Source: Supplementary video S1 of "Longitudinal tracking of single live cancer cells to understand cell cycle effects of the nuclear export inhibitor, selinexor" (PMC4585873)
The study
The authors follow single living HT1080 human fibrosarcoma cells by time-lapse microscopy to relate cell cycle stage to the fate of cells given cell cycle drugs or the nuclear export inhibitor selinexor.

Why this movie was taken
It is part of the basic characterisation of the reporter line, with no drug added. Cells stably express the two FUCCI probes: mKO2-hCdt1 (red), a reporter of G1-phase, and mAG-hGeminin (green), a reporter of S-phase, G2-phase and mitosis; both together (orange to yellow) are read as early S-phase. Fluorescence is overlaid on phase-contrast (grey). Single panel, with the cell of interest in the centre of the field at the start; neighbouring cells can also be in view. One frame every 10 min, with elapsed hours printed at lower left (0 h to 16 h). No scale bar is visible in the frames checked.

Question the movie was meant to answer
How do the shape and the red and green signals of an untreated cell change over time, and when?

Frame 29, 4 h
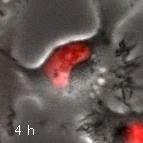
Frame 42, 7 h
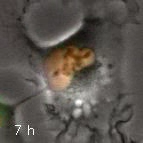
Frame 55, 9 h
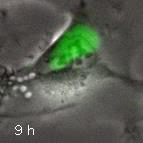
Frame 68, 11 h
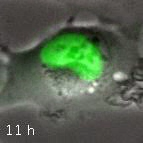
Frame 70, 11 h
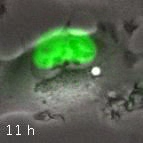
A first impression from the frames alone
The nucleus keeps one polarity relative to the granular centre for about 10 h while swinging back and forth. Seen: at 4-7 h one isolated dark spot marks one nuclear pole and a cluster of patches marks the other. A similar pattern is visible at about 10 h, and an isolated spot is still at one pole at 12.5-14 h. If this is the same spot, it stays at the same end relative to the indented face as the nucleus turns, so the same nuclear face keeps looking at the granular area through G1/S and most of S/G2. Known: the centrosome is tethered to the nucleus by LINC complexes and motors, and nucleoli reflect chromosome arrangement. Inference: nucleus and centrosome turn as one unit, and nuclear architecture is stable through S-phase. The notes followed the hollow but did not use the nucleoli as a landmark.

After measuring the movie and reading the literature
Nucleus and granular centre swing together for hours
In one untreated human tumour cell the bean-shaped nucleus swings back and forth by about 100 degrees, yet its dark nucleolar spots keep their layout and the same hollow side keeps facing the granular part of the cell for about 10 hours; two of four other cells behaved alike and two did not clearly.

What cannot be tested comes first: nothing in these movies marks the centrosome or Golgi and nothing perturbs the tether, so the first reader's centrosome and LINC inference stays open. What can be tested is whether the nucleus keeps one side towards the granular area, and in this one cell it does.

The phase-contrast part of the movie shows nucleoli clearly. With each frame turned to the nuclear axis the same layout returns, a lone spot at one pole and an inverted-V cluster at the other. Over lags up to 8 h the same-pole match wins in 80-92% of pairs over turned or mirrored versions (chance 25%), and the stated refuting gap from 7 h to 10 h is bridged in 36 of 36 overlapping pairs. Against this, only 58% of pairs match across frames 48-59, when a neighbour squeezes the nucleus and the spot cannot be followed alone.

The nucleus really turns. Over 40 min, rotation from nucleoli agrees with rotation of the outline (slope 0.96, median difference 6 degrees), although at frames 52-54 part of the swing is shape change. The hollow ranges over about 100 degrees and the hand-marked granular centre stays within 2 +/- 11 degrees of it (35 frames, r=0.94). The hand reading was not blind; the automatic one is weaker (r=0.59) and its first version failed.

Two of four other movies repeat it. In S2, G1-arrested for about 49 h, the nucleus turns about 270 degrees and back while the granules hold their place in the nucleolar frame (0.97 against 0.14 in the lab frame). S10, given a compound reported to act like no treatment, agrees on a weaker test. S5, CDK1-inhibited with a rounder, blebbed nucleus, does not (0.49 against 0.35), though the measure is noisy. S3 was only viewed and looks loose.

So 3 of 5 cells show the pairing. A tether, a bean-shaped nucleus keyed into an organelle mass, or shared cytoplasmic flow would all fit, and neighbours may drive some swings in S1. In RPE1 cells the Golgi leaves the centrosome in S and G2, so granules cannot stand in for a centrosome.

The source passages, Fig. 1 and supplement text checked do not report it. The parts are known: nuclei rotating with cytoplasm, tracked by nucleoli, and stable interphase chromatin. What is left as new is the reversible, side-locked swing. Deciding the cause needs centrin and Golgi markers with nucleolar tracking, then loss of SUN/nesprin, dynein or myosin II, in both bean-shaped and round nuclei.

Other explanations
1. Specific nucleus-centrosome tether (LINC/dynein) holding one face: consistent, untested; about 30%, not exclusive of the description above.
2. Steric fit or bulk cytoplasmic flow carrying a bean nucleus and a compact organelle mass together: for, tight coupling in bean nuclei (S2 R=0.96) and loose in rounder S5 and S3; Caco-2 nucleus and cytoplasm rotate together (PMC12387757); against, no flow was measured here. About 45%.
3. Neighbours push the nucleus or whole cell: for, in S1 frames 26-42 and 51-60 a neighbour's bright edge lies against the outer face; my halo angle was too unreliable to test it (offset SD 101 deg); against as a general cause, S2 swings with little visible contact. About 40% for driving some S1 swings.
4. The dent moves round a still nucleus: rejected as the main cause by texture slope 0.96 and S2 R=0.98; shape change contributes at S1 f52-54.
5. Alignment, shading or saturation artefact: rejected for the layout by 180-degree and mirror controls; likely explains failed matches around f46-56.

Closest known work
Nearest: PMC12387757 (opened): isolated Caco-2 nuclei rotate with the cytoplasm for more than 8 h, angle measured from two nucleoli. Same: nucleoli as landmark, nucleus and surroundings co-rotate. Differs: always clockwise and shown to be actomyosin-driven; here the swing reverses, the nucleus is bean-shaped and one side faces a granular mass. Left as new: only that reversible, side-locked case, in 3 of 5 cells.
PMC2658736 (opened): marked HepG2 chromatin stable from later G1 on, even with nuclear rotation; so the stable layout is known; no organelle reference.
PMC7290758 (opened): RPE1 Golgi compact at the centrosome in G1, association lost in S/G2; warns against equating granules with centrosome.
PMC10791920 (opened): LINC/dynein places prophase centrosomes on the short nuclear axis; other phase, with markers.
PMC11092853 (opened): centromere groups do not mix from telophase to G1.
PMC6357990 (opening of abstract only): review of LINC and nuclear positioning.

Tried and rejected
Granular direction from total ring texture failed in S1 (relative SD 91 deg). Halo direction as a measure of pushing: unreliable, so neighbour forcing is neither shown nor excluded. Phase-only full-circle registration: 69-80% within 20 deg (14% by chance), failures mainly after frame 45; replaced by two-channel texture with fixed alternatives. Moving-dent and alignment-artefact rivals rejected as main causes. S2 and S5 rotations were chained in coarse steps limited to +/-90 deg (minimum step correlation 0.56 and 0.53), so error can accumulate; S2 was also checked by eye. S10 was not chained and its hollow was not measured. S3 was only viewed. Neighbouring cells within the movies were not tracked.

